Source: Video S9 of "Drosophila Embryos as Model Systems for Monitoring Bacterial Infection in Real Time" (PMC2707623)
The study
The authors inject bacteria, or a purified bacterial toxin, into living Drosophila embryos and film the embryonic hemocytes (macrophage-like, normally motile phagocytes) by confocal time-lapse. The toxin is Mcf1 (Makes Caterpillars Floppy 1), from the insect pathogen Photorhabdus. Fly genetics is used to test which host cell functions matter for the response to it.

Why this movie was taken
It is part of the test of the small GTPase Rac, a regulator of the actin cytoskeleton. Hemocytes express dominant-negative Rac (RacN17) and GFP, driven by srpGAL4 and crqGAL4; the embryo, about stage 15, was injected with purified Mcf1. Green is GFP, which marks the hemocytes and is not a specific actin label. Single panel, 63x objective; the methods give four optical slices every 120 s. The movie lasts 60 min over 30 frames. The delay between injection and the first frame is not stated; no clock or scale bar is visible in the frames supplied.

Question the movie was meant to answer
How do RacN17-expressing hemocytes behave after Mcf1 injection, in their shape, protrusions and movement?

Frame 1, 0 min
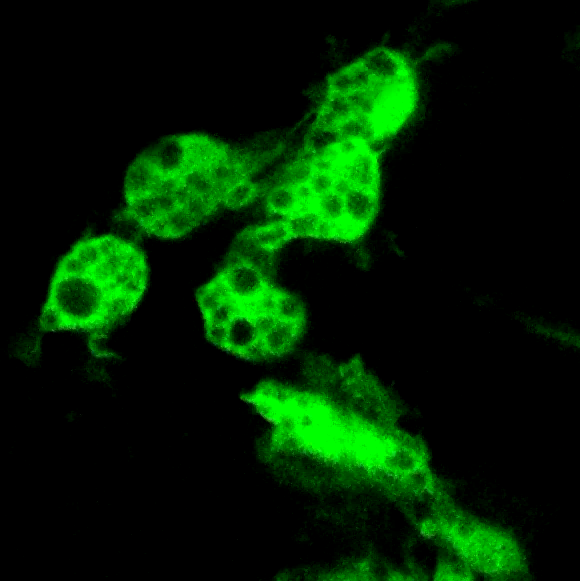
These are embryonic hemocytes, macrophages that crawl through the body cavity, clear dying cells and engulf microbes. They normally advance on broad, thin lamellipodia, which form when active Rac promotes branched actin assembly beneath the membrane. RacN17 is thought to tie up Rac's activators, so this signalling should be weakened but perhaps not abolished. The study reports that wild-type hemocytes given Mcf1 freeze: actin-rich protrusions still form but become static, and migration stops. It also reports that RacN17 itself impairs migration, so the telling question is whether the protrusions keep changing.

At this point the cells are intact and retain cytoplasmic GFP, so their membranes have not grossly failed. Most are compact and rounded, packed with GFP-excluding compartments that are probably phagosomes or other vacuoles, perhaps holding apoptotic corpses. Their protrusions are sparse: short, thin processes and tapered bridges toward neighbours, which may be contacts or overlaps. One elongated hemocyte differs, with faint, ragged sheets of cytoplasm along its flanks, so some spreading capacity survives RacN17.

Rounding and vacuolation could come from RacN17, heavy corpse uptake or early toxin action. Toxin need not be involved in the vacuoles: hemocytes lacking SCAR or Arp3, which build lamellipodia downstream of Rac, carry about twice the normal number of corpses at this stage (PMC7262594). With an unknown delay since injection, a single frame cannot separate these causes, nor show whether the cells are moving.

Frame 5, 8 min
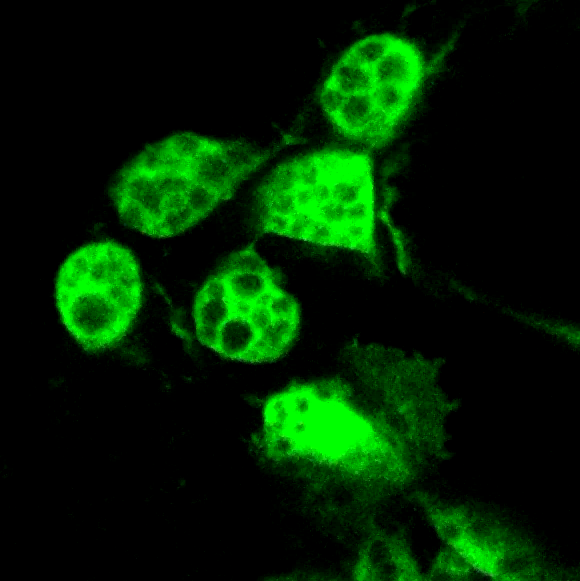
The hemocytes are still actively remodelling their edges, so at this point Mcf1 has not frozen them, although their cell bodies barely travel. The elongated hemocyte draws its body into a compact mass within about 2 min, then widens its flank sheet into a broad, thin fan with a spiky margin. This looks like a lamella built by actin assembly, probably using residual Rac activity or another route that RacN17 leaves open.

Retraction runs alongside. The leftmost cell still trails processes at 4 min but has lost most of them by 6 min and become smoothly oval. The thick, vacuole-bearing bridge between the central cell and the one below it thins to a fine point of contact, probably because actomyosin pulls the cytoplasm back while adhesion holds the tip.

All these cells remain vacuolated; rearranged vacuoles in the uppermost cell could reflect a focal shift. Continued protrusion fits Rac inhibition blunting the toxin, but an early stage of intoxication could look the same.

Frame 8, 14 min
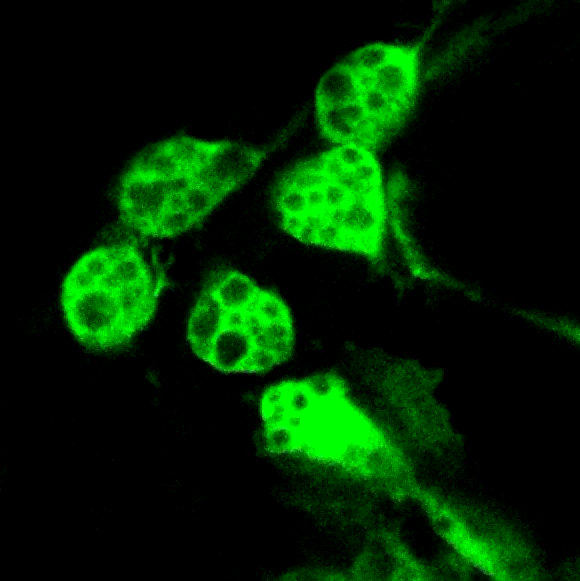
The hemocytes keep reshaping their edges but go almost nowhere: cell bodies shift by only a fraction of a diameter in 6 min. The fine contact between the central cell and the one below it is gone by 10 min, so adhesion no longer holds the tip. The lower cell's ragged apex then smooths by 14 min, while the central cell draws in its flank and stays pressed against the uppermost cell. Cortical actomyosin tension probably drives this rounding once adhesion lets go.

On its opposite side the central cell is gaining a partner. A curved process along its flank reaches toward the tip of a long process from a neighbour whose body lies out of view, and by 14 min faint material nearly closes the gap between them.

Thin processes turn over faster. The lower cell has a slender extension at its base at 10 min that is gone by 12 min, and a hooked process beside the leftmost cell becomes a short, branched tuft, its owner unclear. The elongated hemocyte keeps its fan, though the margin is less spiky and does not advance, suggesting that protrusion and retraction roughly balance.

The lower cell's large vacuoles keep their arrangement, with no visible fusion. Dynamic edges argue against complete actin paralysis, but poor travel could come from RacN17 itself.

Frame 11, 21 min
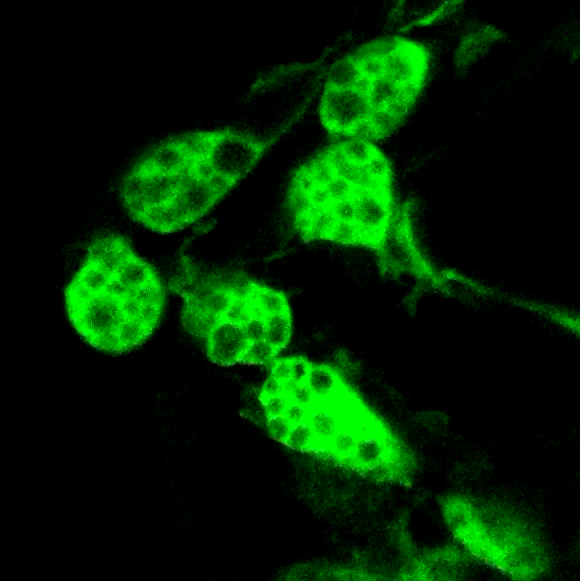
The hemocytes redistribute protrusion: one rounded cell spreads again while the elongated one withdraws. The lower cell, smooth at 14 min, pushes a faint veil toward the leftmost cell by 17 min, which fills into a broad lobe by 19 min. By 21 min a thin, irregular process lies beyond the lobe, its owner unclear. A blunt spike on the lower cell's opposite side appears and is gone within about 2 min. Its rounding was therefore reversible rather than terminal intoxication, and actin-driven extension is probably still available despite RacN17 and toxin.

The central cell's flank process and the long process from its out-of-view neighbour become one continuous strand by 19 min, which is thicker and brighter by 21 min. The two cells have probably made contact, though overlap could mimic a join.

The elongated hemocyte's fan is still broad at 17 min, shrinks by 19 min and is faint and patchy by 21 min, so the earlier balance has tipped toward retraction, though focal drift may exaggerate the loss. Its bridge to the neighbour behind thins and parts, probably through contraction and adhesion release, while its front meets the lower cell.

The leftmost cell raises a blunt knob. Bodies still move only slightly, so lively edges do not become sustained migration.

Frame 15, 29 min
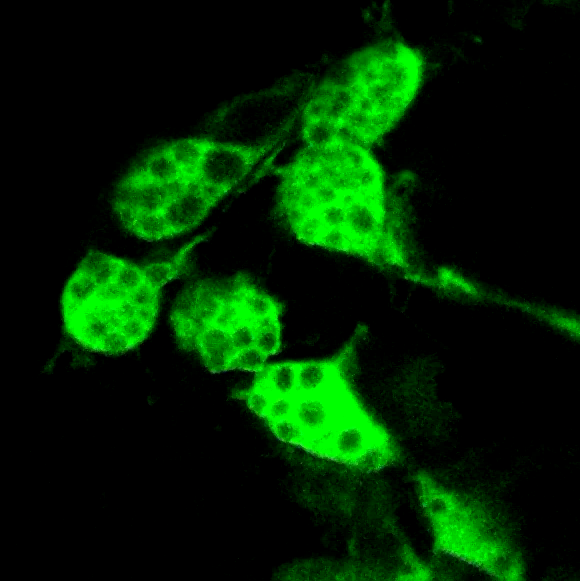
Protrusion shifts again: the lower hemocyte withdraws while the leftmost and elongated ones extend. The lower cell draws in its lobe by 23 min and stays rounded, yet the irregular process beyond it persists beside the leftmost cell. By 27 min the leftmost cell appears joined to a lobe there holding GFP-excluding compartments, which becomes a tapered arm by 29 min; vacuoles have probably moved into it, or it is a small attached fragment.

The elongated hemocyte grows a flank process that curves out by 25 min, then narrows into a straighter spike with its base drawn to a corner. This suggests tension on an adhered tip. A faint veil also returns on the flank where its fan had been, visible at 25–29 min, so that cell has not lost its ability to spread. Fewer, larger vacuoles are visible in it, through fusion or a focal shift.

The strand between the central cell and its out-of-view neighbour holds throughout. The neighbour's end thickens into a bright bulb by 29 min while the central cell's side stays thin, as if cytoplasm were gathering at the junction.

Bodies still barely travel, so RacN17 and toxin together leave local extension and contraction working without productive migration.

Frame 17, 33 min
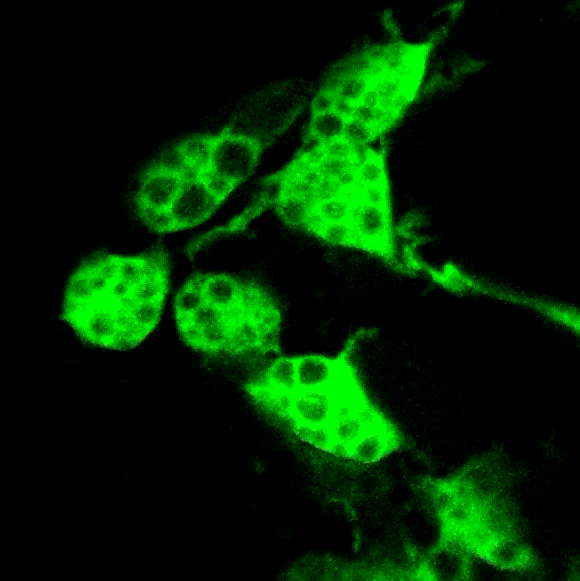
The central hemocyte appears to turn from rounded to polarised in about 2 min. It is still blunt at 31 min, with only faint strands and fragments on that side; by 33 min its body is angular and a long, tapered arm reaches toward the gap beside the lower cell. An arm about a cell diameter long is unlikely to have grown from nothing in that time. Existing strands probably thickened, came into focus or joined with the process formerly beside the leftmost cell, which softened into a ragged lobe at 31 min and is now absent there. That leaves the lobe's ownership unresolved. Cortical tension along the arm probably pulls the body into corners.

The uppermost cell also puts out a spiky veil, then draws its outer end into a sharp corner bearing thin processes. Meanwhile the leftmost cell rounds up, and the elongated cell's spike thins and hooks, perhaps as its tip loses tension.

Vacuole patterns change in several cells at once, so a focal shift is likely: vacuole fusion cannot be inferred, and part of the apparent polarisation may be a change of plane. Protrusive capacity still probably persists with toxin and RacN17, but bodies shift only slightly.

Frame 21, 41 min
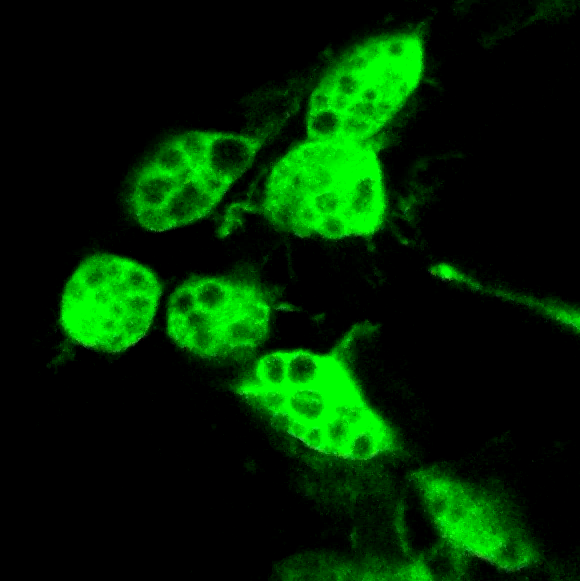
The central hemocyte gives up its polarity and rounds, reversing the shape it took at 33 min. Its tapered arm has collapsed to faint strands by 35 min. The angular corner facing the neighbouring process stays drawn out until the link breaks up into ragged remnants at 37–39 min, and is blunt by 41 min. Losing that attachment probably let cortical actomyosin tension pull the body round. The neighbour's process stays extended with a blunt end, so the failure was at the contact.

Rounding does not stop protrusion: by 39–41 min the same cell bears fine, straight filaments and a kinked process. The lower hemocyte extends a thread by 37 min that is short and ragged at 39 min, then bears a spike at 41 min. These look like filopodia or retraction fibres, both possible with weakened Rac; hemocytes lacking SCAR or Arp3 also rely on long filopodia to reach debris (PMC7262594). The uppermost cell loses its spiky corner and smooths, while the leftmost and lower cells were already round and the elongated cell keeps its corners.

Bodies still barely travel. The rounding is therefore mainly the central cell's own response to a lost contact. The reported effect of Mcf1 on wild-type hemocytes is static protrusions, so this turnover argues against freezing.

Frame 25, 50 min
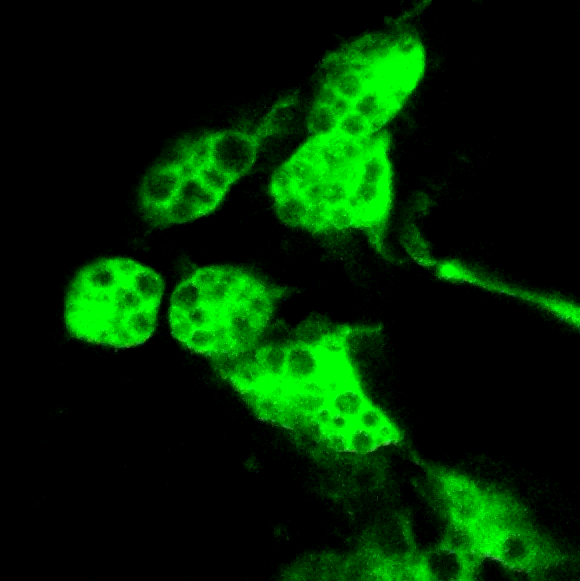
The hemocytes spread again, so the central cell's rounding near 41 min was reversible. The central cell rebuilds a corner facing the neighbour's process: a small point at 46 min becomes a spike by 48 min and a curved, tapered arm by 50 min. Beside it, ragged strands reach the neighbour's tip from 46 min and give way to a thin lobe by 50 min, so the cells are probably re-establishing the lost contact, though a continuous join is not clear.

A second, much fainter sheet widens beneath the central cell from 48 min, toward the lower and elongated cells. It has the broad, even look of a lamella, probably the central cell's own, so residual Rac or another route can still build one.

Elsewhere, the lower cell sends a thin strand toward the central cell by 48 min but keeps only a short spike at 50 min. The elongated cell spreads thin, scalloped veils, and the uppermost cell broadens a ruffled flank. Vacuole patterns also change after 46 min, so a focal shift may exaggerate this spreading.

The leftmost cell stays round and loses its tuft. Actin-driven protrusion thus probably persists cell by cell, while bodies still barely travel.

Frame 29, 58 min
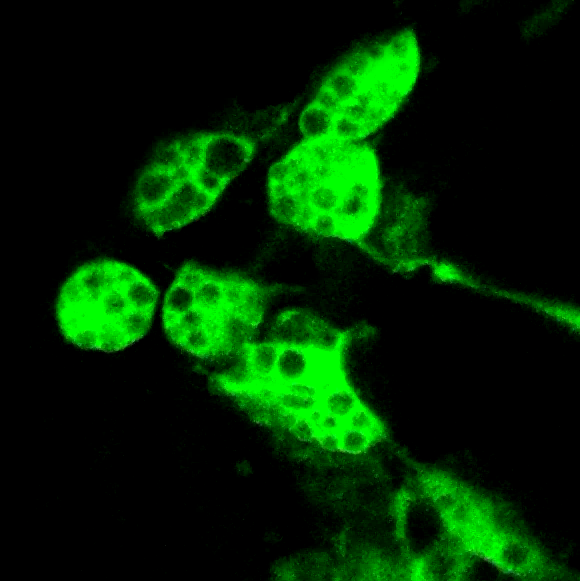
The central hemocyte appears to regain the contact it lost earlier, but not in one step. Its arm and the strands beside it reach the neighbour's bulb by 52 min, a narrow gap shows at 54–56 min, and arm and bulb look continuous again at 58 min. The contact is probably being made and tested repeatedly, although overlap or small focal changes could mimic a join. Beside the arm, a lacy, perforated sheet at 52–54 min fills into a broad veil by 56–58 min, as if actin-driven spreading closes the gaps between strands; which cell owns it is unclear. The faint lamella-like sheet beneath the central cell persists throughout.

The elongated hemocyte builds a small sheet of its own: looped ruffles at 52 min become a domed lobe by 54 min that persists to 58 min. Meanwhile the uppermost cell loses its ruffled flank and tapers, so protrusion and retraction still run independently in each cell.

The leftmost cell stays round, and all bodies remain nearly in place. Nearly an hour of reversible remodelling argues against complete toxin-induced paralysis and fits Rac inhibition blunting Mcf1. The study reports that RacN17 itself impairs migration, so poor travel is expected even without toxin; residual toxin action could still add to it.

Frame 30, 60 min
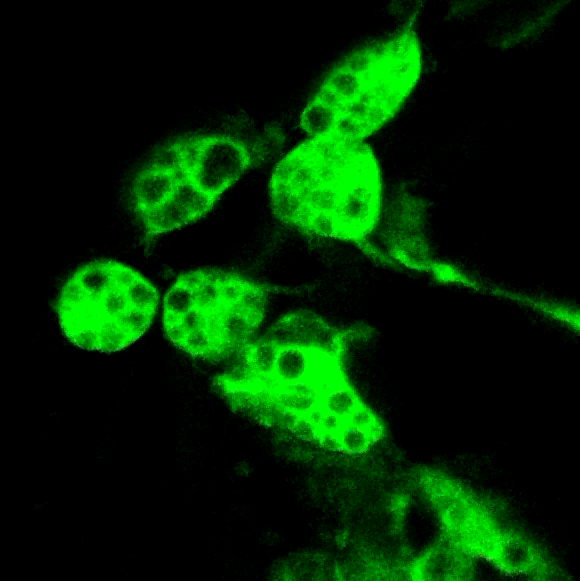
The hemocytes are still remodelling their edges at the end of the hour, with extension and retraction running side by side. The uppermost cell sends a fine, straight process from its tapered tip within 2 min, probably a filopodium-like extension, although a fibre coming into focus could look the same. The lower cell loses the corner facing the leftmost cell and rounds, keeping a thin strand on its opposite flank, as cortical tension would produce. The central cell's arm and neighbouring veil persist, so its apparent contact is holding, as does the elongated cell's domed lobe.

In the cell with the largest vacuoles, a small compartment beside the biggest one is no longer distinct and the big one looks larger. This could be fusion or a focal shift.

GFP remains inside all the bodies, which barely move. Sustained protrusion without travel fits RacN17 protecting hemocytes from freezing while leaving them poor migrants. The study reports that constitutively active RacV12 also blocks freezing, so Mcf1 may depend on normal Rac switching rather than simply on high Rac activity; this movie alone cannot show which.

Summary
Hemocytes shape themselves by balancing actin-driven protrusion against adhesion and cortical actomyosin tension; RacN17 should weaken the Rac arm of protrusion. Through the hour after the first frame, these cells kept remodelling reversibly but travelled little. At 0 min most were compact and vacuole-filled, with sparse processes. The elongated cell's fan doubled by 8 min, was mostly gone by 21 min and returned faintly at 25–29 min. The lower cell lost its bridge to the central cell by 10 min, rounded by 14 min, then apparently spread again by 19 min.

The central cell joined a neighbour's long process by 19 min, looked polarised at 33 min (partly, perhaps, a focal shift), and lost the link and rounded at 39–41 min. It extended an arm from 46–50 min, with a broad, faint sheet beneath it, and touched the process again from 52 min, continuously at 58–60 min. The elongated cell raised a domed lobe by 54 min. Cells changed independently. Over the hour the lower cell shifted about 0.4 of its diameter toward the leftmost cell, which moved about a quarter of its own. GFP stayed inside the bodies, so membranes did not grossly fail.

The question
After Mcf1 injection, RacN17 hemocytes are mostly rounded and vacuolated, yet keep making and withdrawing thin processes, tapered arms and occasional broad veils. The fan at 8–14 min, the link lost by 39 min and the extension from 46–60 min show this best. Their bodies shift slowly and do not migrate productively.

This fits Rac inhibition preventing the freeze. In the study's wild-type cells given Mcf1, protrusions stay spread but static for the hour; their outlines change about 6% per frame, against 13% here, though the markers differ (GFPmoesin there, GFP here). Two cautions remain. Wild-type cells given less toxin also ruffle without migrating, with a similar 13% change, so dose matters and is not stated for this movie. RacN17 itself is reported to impair migration, so poor travel says little about Mcf1. RacV12 is reported to block freezing too, which suggests a need for normal Rac switching rather than merely high Rac activity.

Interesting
1. The central cell made, lost and apparently regained contact with the same neighbouring process, with a brief gap at 54–56 min. Residual strands may guide re-adhesion; confidence is moderate for the sequence, low for a true join. Labelling the two cells differently, with actin and adhesion markers, would test it.

2. Neighbours differed: the leftmost cell stayed round from about 46 min while the central and elongated cells spread. This could reflect unequal RacN17 level, toxin uptake or adhesion. I am fairly confident of the difference, not its cause. Tagged RacN17 and fluorescent toxin could be measured cell by cell.

3. The cell beside the leftmost and central cells shows larger, more distinct GFP-excluding compartments later (33–60 min) than at 0 min. These could be fusing phagosomes, delayed corpse degradation or toxin-induced vacuoles. Hemocytes lacking SCAR become engorged with undigested corpses, and blocking apoptosis partly restores their motility (PMC4194352), so corpse load might itself hold these cells back. Confidence is low because focus shifts. Full-depth imaging with endosomal, lysosomal and corpse markers, with and without Mcf1 and with apoptosis blocked, would separate these possibilities.

